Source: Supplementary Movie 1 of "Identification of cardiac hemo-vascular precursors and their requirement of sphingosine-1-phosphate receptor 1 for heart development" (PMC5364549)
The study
The authors trace and ablate cells labelled by the endothelial enhancer of the SCL gene in mouse embryos, and test what these cells do in heart development. They also transplant embryonic hearts into adult mice.

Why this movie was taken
It documents the transplantation method at the time of harvest. Whole hearts from E9.5 mouse embryos were placed under the kidney capsule of adult wild-type hosts, one to three per host. The text first cites the movie for ER-GFP-Cre;R26 mTmG hearts, studied 5 days after surgery, and later for the method in general, so the exact genotype is not certain. The view is a single colour panel that looks like ordinary light, with no obvious fluorescent marker: a pink tissue surface with several rounded red and brownish areas. It seems to be filmed off a monitor (a mouse pointer is visible), so shifts of the whole picture may come from the camera. No labels, clock or scale bar; which areas are transplants is not marked.

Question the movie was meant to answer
What is the state of the transplanted tissue at harvest, and what, if anything, changes in it during the recording?

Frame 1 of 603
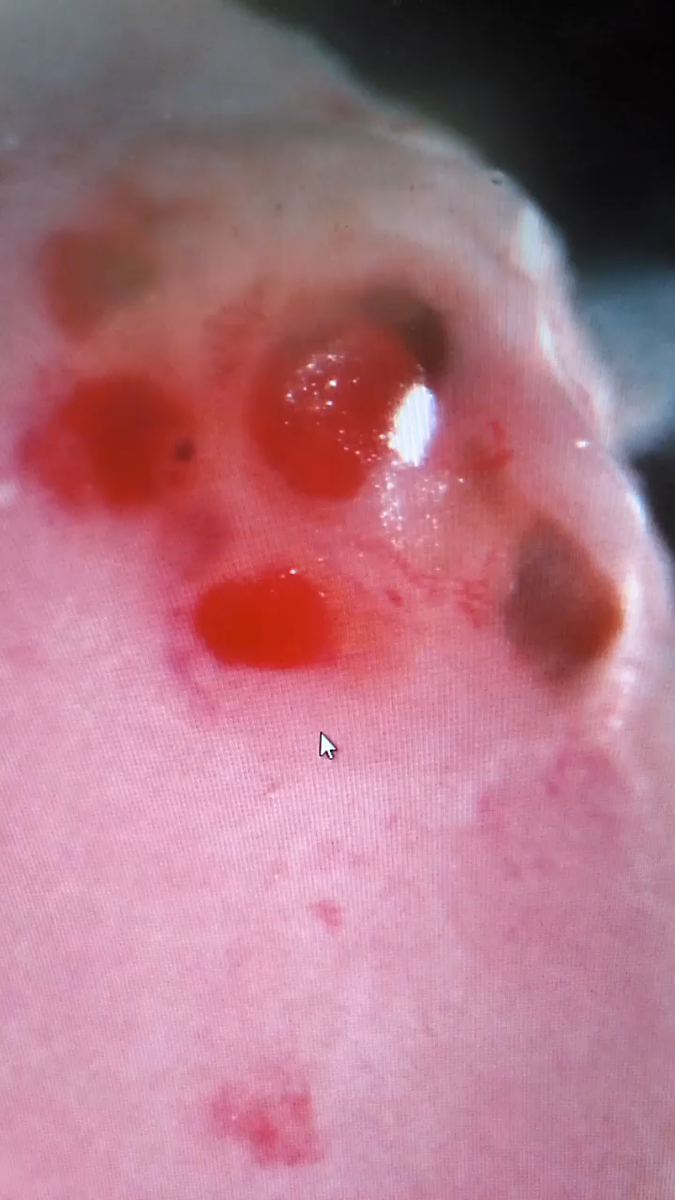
The adult kidney here serves as a living culture bed: its thin fibrous capsule holds a graft against densely vascularised cortex, which can feed it by diffusion at first and later, in other subcapsular grafts, through host vessels. At E9.5 the donor heart is a looped tube of myocardium lined by endocardium, and it already beats because its cardiomyocytes generate their own calcium-driven rhythm, with no nerve needed. Transplantation tests whether such a heart can survive and go on developing outside the embryo, so that the fate of SCL-enhancer-labelled endothelial and endocardial cells, or the effect of losing them, can be followed. Unlabelled light cannot show those cells.

At harvest, one pole of the kidney carries several rounded, haemoglobin-rich swellings beneath a glistening surface, while the cortex farther away is smoother and paler. The vivid ones probably hold pooled blood, in graft chambers or in bleeding around them; the brownish ones may hold older, deoxygenated or clotted blood, or lie deeper. Fine blood-filled streaks between them suggest small vessels or leaked blood, but do not prove that the host perfuses the grafts. There are more swellings than the one to three hearts implanted, so not every one need be a separate heart. Whether any tissue contracts cannot be judged from one frame; rhythmic local movement, distinct from whole-picture shifts, would be the sign.

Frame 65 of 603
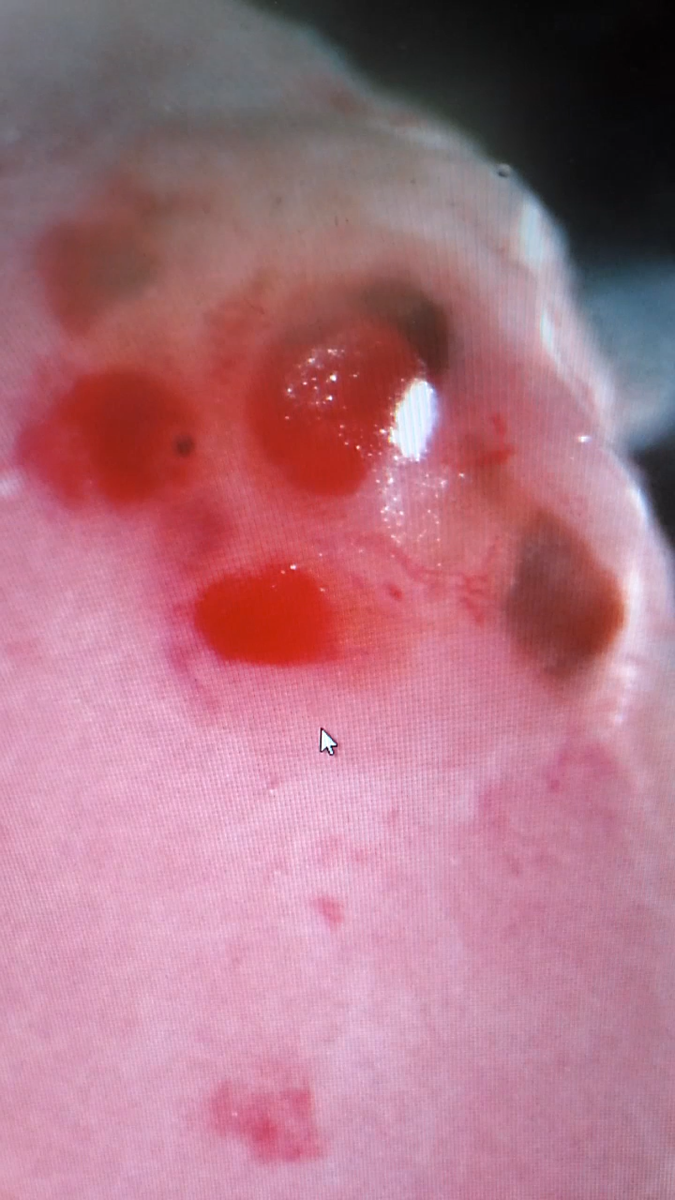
Living muscle in the grafted region probably contracts once in this interval. Near frame 17 the vivid swelling nearest the pointer is briefly pulled toward the kidney margin: its far edge draws inward and its outline shrinks by about 2%, and within some 12 frames it is back. The other blood-rich swellings and the fine blood-filled streaks are tugged at the same moment but less. The pointer does not make this jump, so the camera is not the cause. A fast pull, a slower release and full recovery are what a twitch of cardiomyocytes would give, as their calcium rises and is cleared again. One event cannot yet show a rhythm, and a passing movement of the host is still possible.

Frames 1 and 65 both fall in rest, so they look alike, and the slow upward shift between them is shared with the pointer. The swellings keep their size, depth of colour and spacing, and the streaks neither lengthen nor spread. This argues against brisk bleeding or rapid drainage, so the blood is probably held within chambers, vessels or clots. It says little about perfusion, because flow through a filled vessel need not alter its outline.

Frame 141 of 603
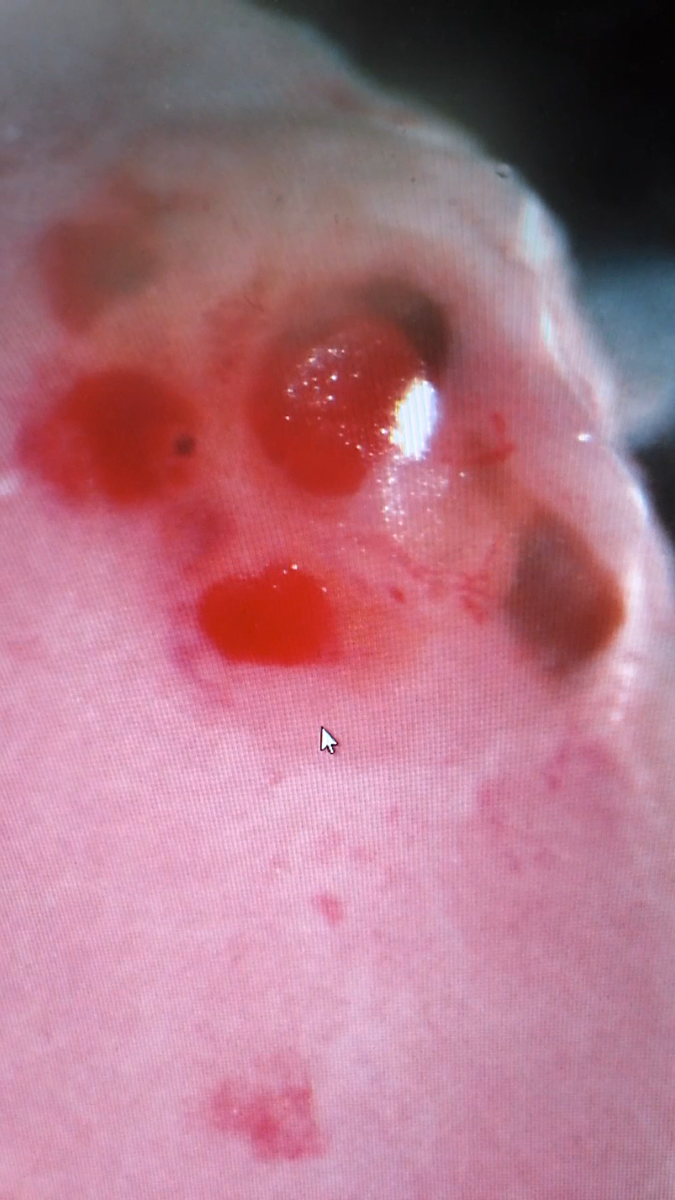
The graft muscle contracts twice more, near frames 77 and 141, and frame 141 catches it close to its peak. With the earlier twitch near frame 17 this makes three, spaced about 60 and 64 frames apart, so a regular beat is now the best reading. At frame 141 the vivid swelling nearest the pointer is more angular: its edge away from the kidney margin draws inward, a small shoulder stands out on top, and its outline shrinks by about 4%. The pointer stays still, so the camera does not explain this.

The pull comes mainly from pale, domed tissue between the vivid swelling and the brownish one at the kidney margin. The vivid swelling and the fine streaks shift toward it, the lower lobe of the large glistening swelling is drawn the same way, and the cortex on the opposite side moves slightly to meet them. Such convergence on one spot fits a shortening heart under the capsule, with the blood-filled swellings dragged and squeezed, better than a host pulse or breath, which should push outward or shift the kidney as a whole. That the pale tissue is the donor myocardium is inferred, because nothing labels it. The swellings show no net growth, drainage or spreading of blood.

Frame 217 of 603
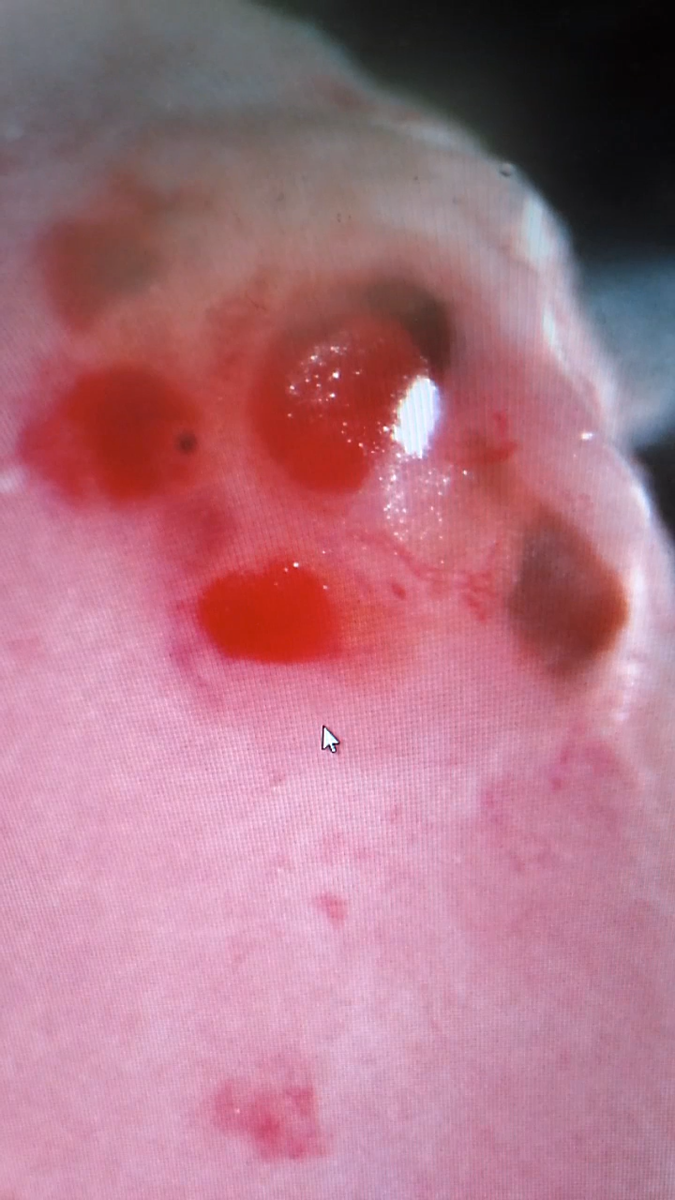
The graft muscle relaxes after the contraction at frame 141, beats again near frame 209, and by frame 217 has almost completed its next relaxation. The vivid swelling nearest the pointer regains its longer, rounder outline as the edge that had drawn inward moves out again, and the large glistening swelling slides back with it. The pull builds within about 6 frames and takes about 12 to fade, then the tissue rests for most of the cycle.

Full recovery after each pull is what cardiomyocytes do when they clear calcium and the stretched surroundings spring back, whereas leakage or clotting would leave a lasting change. So some cardiomyocytes very probably still cycle calcium and have working contractile machinery at harvest. The four beats so far are 60 to 68 frames apart, which points to a pacemaker rather than chance twitches.

The swellings and nearby cortex move at the same moment and less with distance on most sides, so one contracting source probably tugs on all of them. Blood in the brownish swellings and fine streaks shows no clear change, so perfusion is still unproven.

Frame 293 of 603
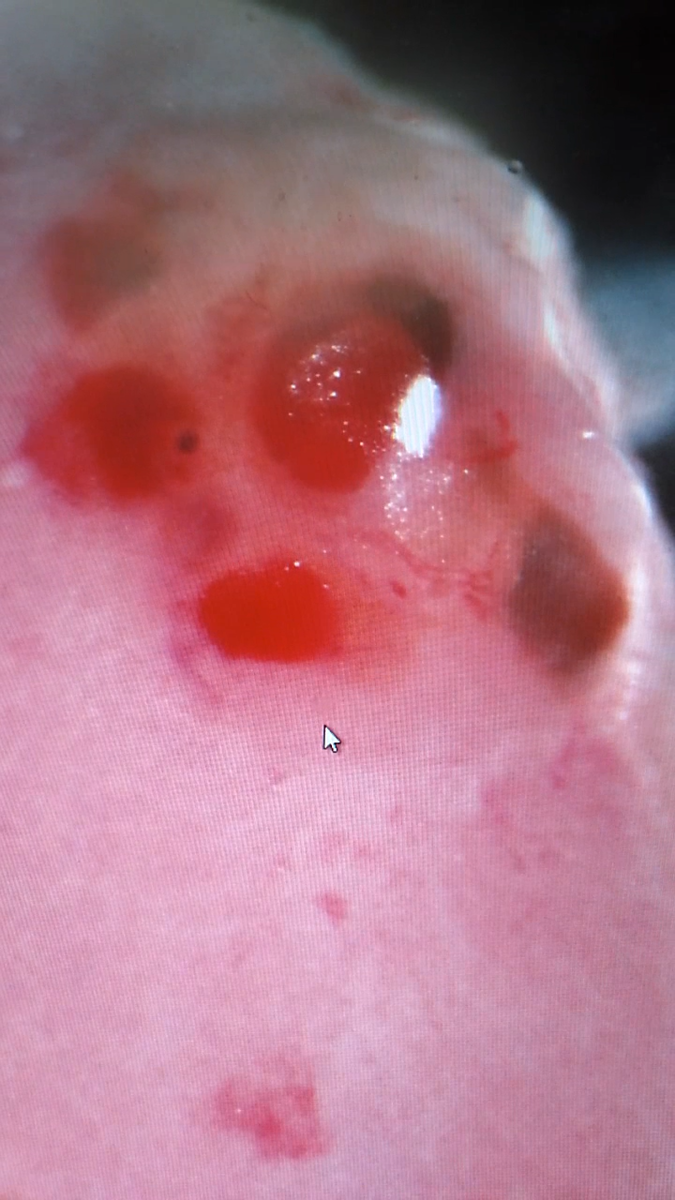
The graft muscle beats once more, near frame 279, about 70 frames after the last beat, and is back at rest by frame 293. At the peak the vivid swelling nearest the pointer is again pulled toward the kidney margin and its outline shrinks by about 3%, as it did in earlier beats. By frame 293 its far edge has returned, so the slight angularity of its upper edge then is its resting shape and not a contraction.

The same pull, in the same direction and of similar size each time, is what a paced piece of myocardium would produce, and it fits poorly with clotting or slow leakage. The large swelling moves at the same moment as the vivid one, but less, so it is probably tugged and need not beat itself. The short hooked streak between the large swelling and the kidney margin is also tugged during the beat, which does not show flow.

The brownish swellings show no beat of their own, and no blood spreads or drains, so the grafted region as a whole remains stable.

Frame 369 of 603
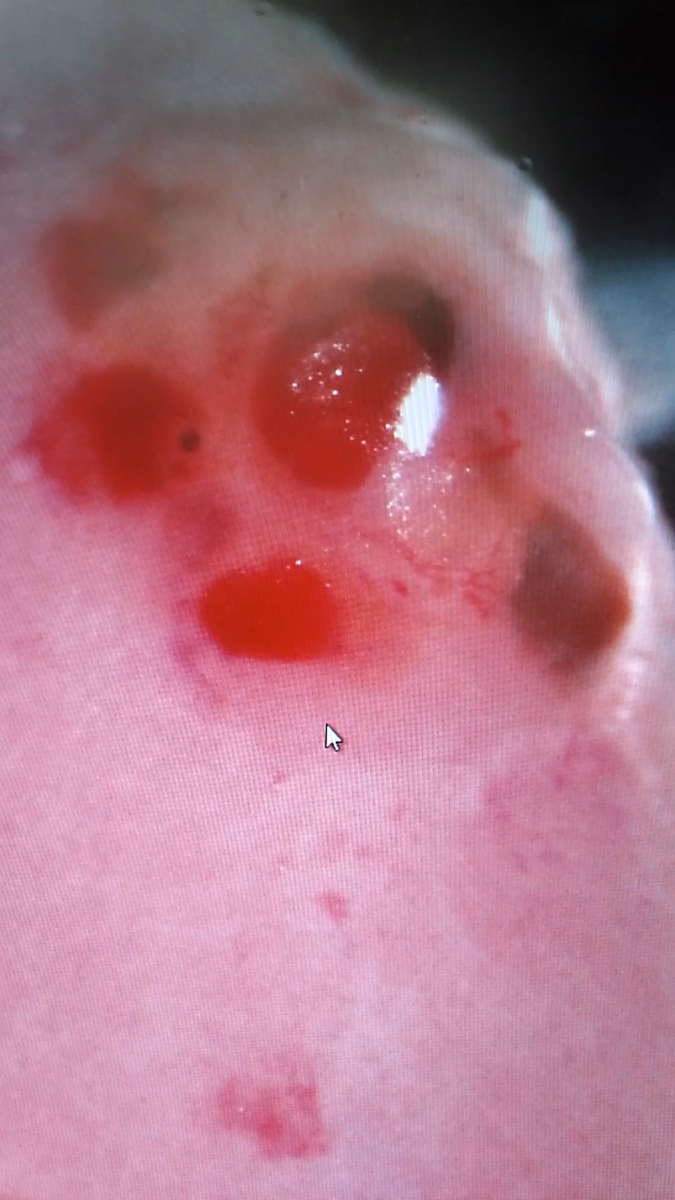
The graft muscle keeps its rhythm, with one beat near frame 347, about 68 frames after the last, and it is at rest again by frame 369. The vivid swelling nearest the pointer is briefly drawn toward the pale domed tissue beside it, its outline shrinking by about 3%, then returns to its earlier shape. The fine streaks and the large glistening swelling follow at the same moment. The beat is no weaker than earlier ones, so the muscle still has energy and a working pacemaker at this point of the recording.

Between beats there is no net change in the size, blood content or spacing of the swellings, which shows that each squeeze is fully reversed and moves no visible blood out of them. The short hooked streak bends a little with the beat without lengthening, so it shows neither vessel growth nor fresh bleeding.

The brownish swelling near the kidney margin shifts only slightly, as passive tissue would. It may hold clotted blood or non-contracting tissue, but this does not show that it is dead. Perfusion remains untested.

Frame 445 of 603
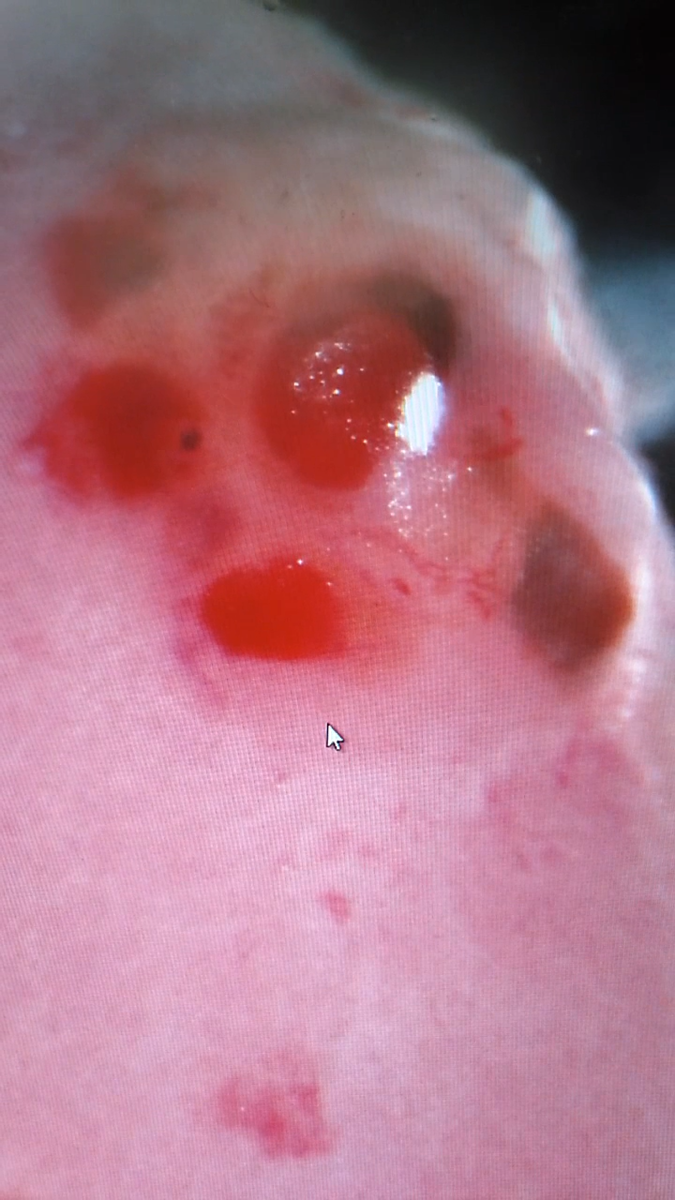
The graft muscle beats again near frame 413, about 66 frames after the last, and is relaxed at frame 445. The pull on the vivid swelling nearest the pointer is as strong as any so far: its far edge moves inward and its outline shrinks by about 4% before recovering. Surrounding structures are drawn in at the same moment, more weakly farther from the pale domed tissue, so a single contracting source still explains the movement. The seven beats so far are 60 to 70 frames apart, steadier than twitches of dying or injured muscle would probably be.

The blood does not move with this rhythm in any visible way beyond being squeezed and tugged. It stays confined to the same swellings and surface spots, so their walls, the capsule or clotting probably hold it in place, and no active bleeding is visible. The short streak near the kidney margin keeps its hooked form, showing neither growth nor flow. The brownish swellings also stay as they were, so whether they contain living heart tissue remains unknown.

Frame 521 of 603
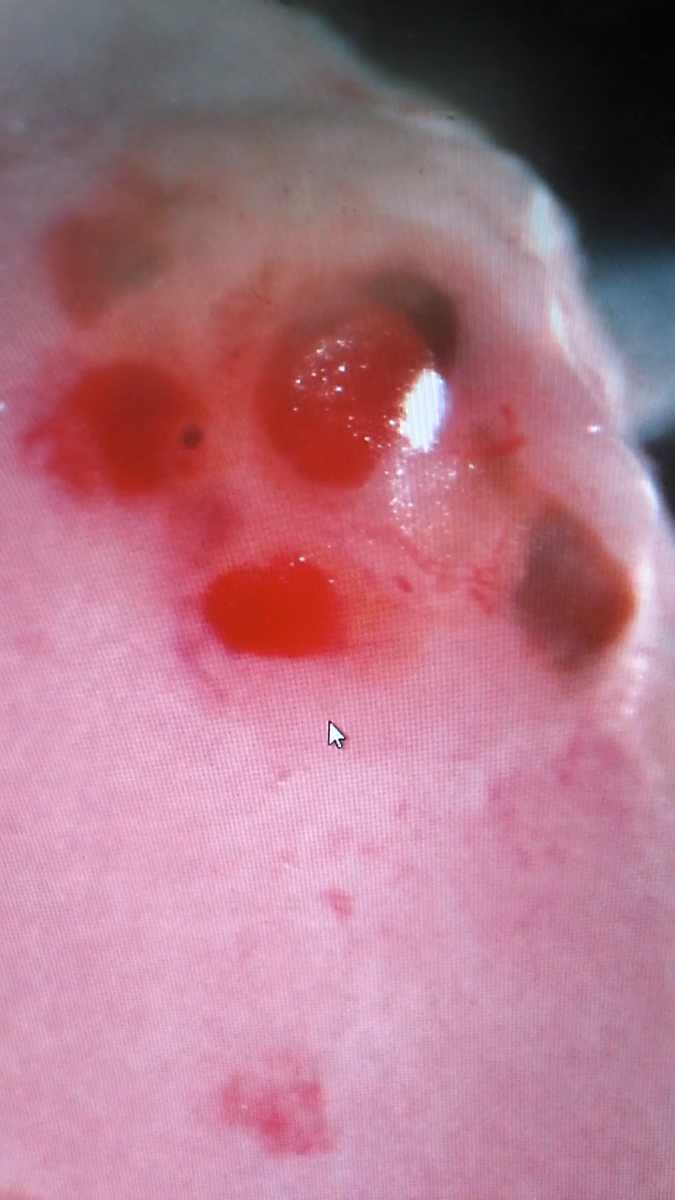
The graft muscle beats near frame 477, about 64 frames after the previous beat, and rests again at frame 521. The vivid swelling nearest the pointer is pulled toward the kidney margin and springs back, its outline shrinking by about 2%, a little less than in the strongest beats. The lower lobe of the large glistening swelling is drawn along at the same moment. The small differences between frames 445 and 521 lie within rest and say nothing about contraction, and the slight upward drift is shared with the pointer.

The rhythm therefore shows no clear slowing so far. Embryonic heart muscle makes its own beat, so this would not need nerves, although it does need enough stored or delivered energy.

The blood remains in the same swellings, surface spots and hooked streak, with no spread, which again fits blood held in chambers, vessels or clots. Beating shows that some muscle is alive, but steady colour does not distinguish perfused tissue from trapped blood. The connection to host vessels would need histology or a perfused tracer to settle.

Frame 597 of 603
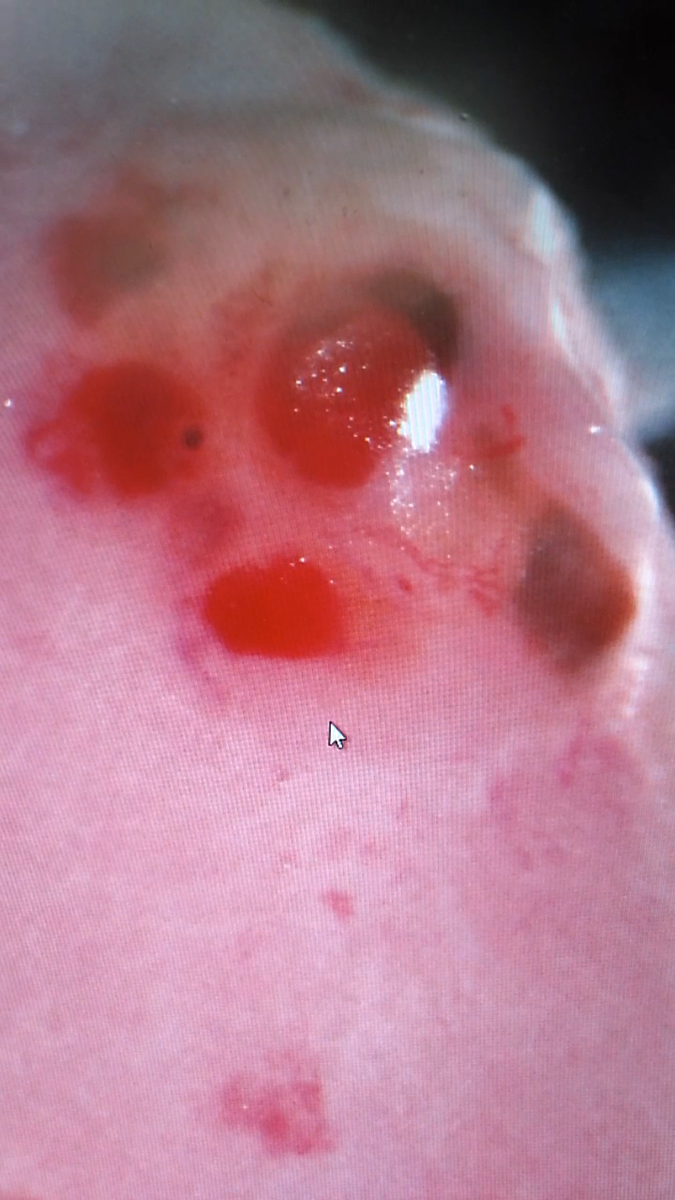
The graft muscle beats once more, near frame 545, about 68 frames after the one before, and is at rest in frame 597. The vivid swelling nearest the pointer is again drawn toward the pale domed tissue, with its outline about 3% smaller, and recovers. This is the ninth beat, and the nine are 60 to 70 frames apart with no progressive slowing. The pull is at the lower end of its earlier range, too slight a difference to call fading. The small shoulder on the swelling at frame 597 belongs to its resting shape.

The swelling beside the small dark spot shows a clearer loop of blood at its outer edge. This could be a small vessel or a fringe of leaked blood, but fine detail there is sharper than before, so it is not evidence of new filling or growth. The hooked streak and brownish swellings stay as they were.

Overall, the tissue at harvest is blood-rich and stable, without visible active bleeding, and some of it contracts regularly. The myocardium driving this is very probably alive, but these views do not establish how many of the swellings belong to donor hearts or whether host vessels perfuse them.

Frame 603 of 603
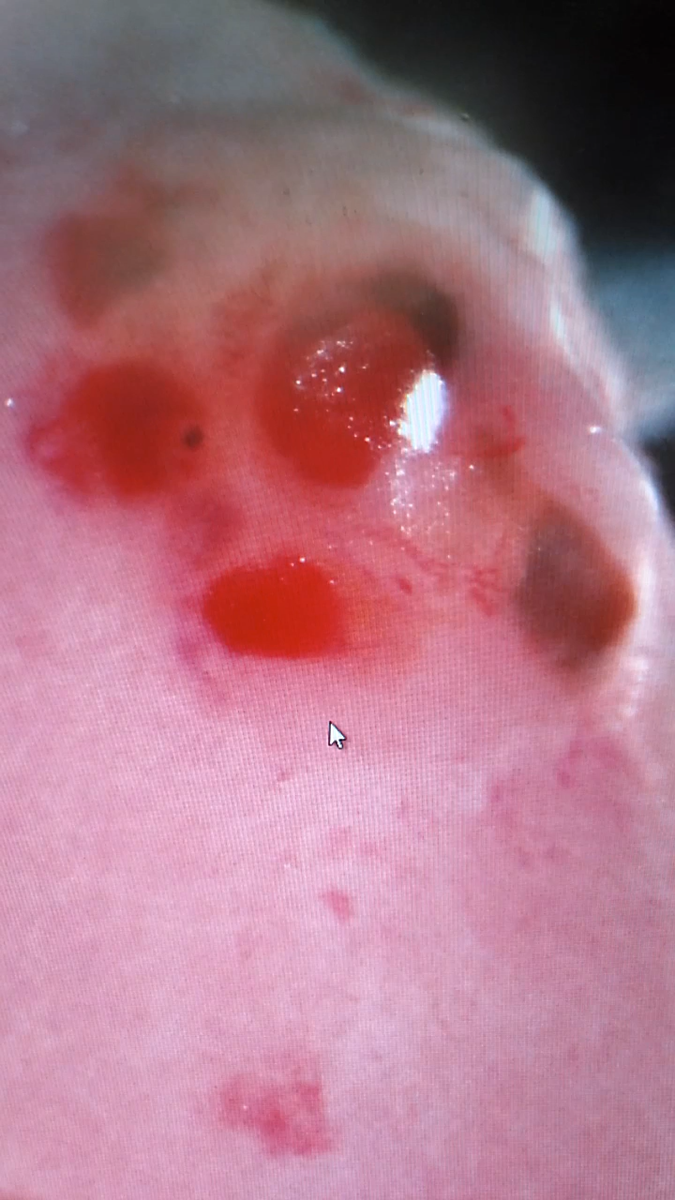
The graft muscle is at rest in these last few frames, and the grafted region shows no clear event. The vivid swelling nearest the pointer and its neighbours hold their resting positions; the slight differences in outline are within the variation seen between beats. This stillness is expected and not a sign that the myocardium has stopped. The recording ends about 58 frames after the last peak, while successive peaks have been 60 to 70 frames apart, so it stops just before the next beat would be due.

The blood stays within the same swellings, probably held by walls, capsule or clots. Survival of some contracting muscle is well supported by the earlier beats, whereas host perfusion remains unproven.

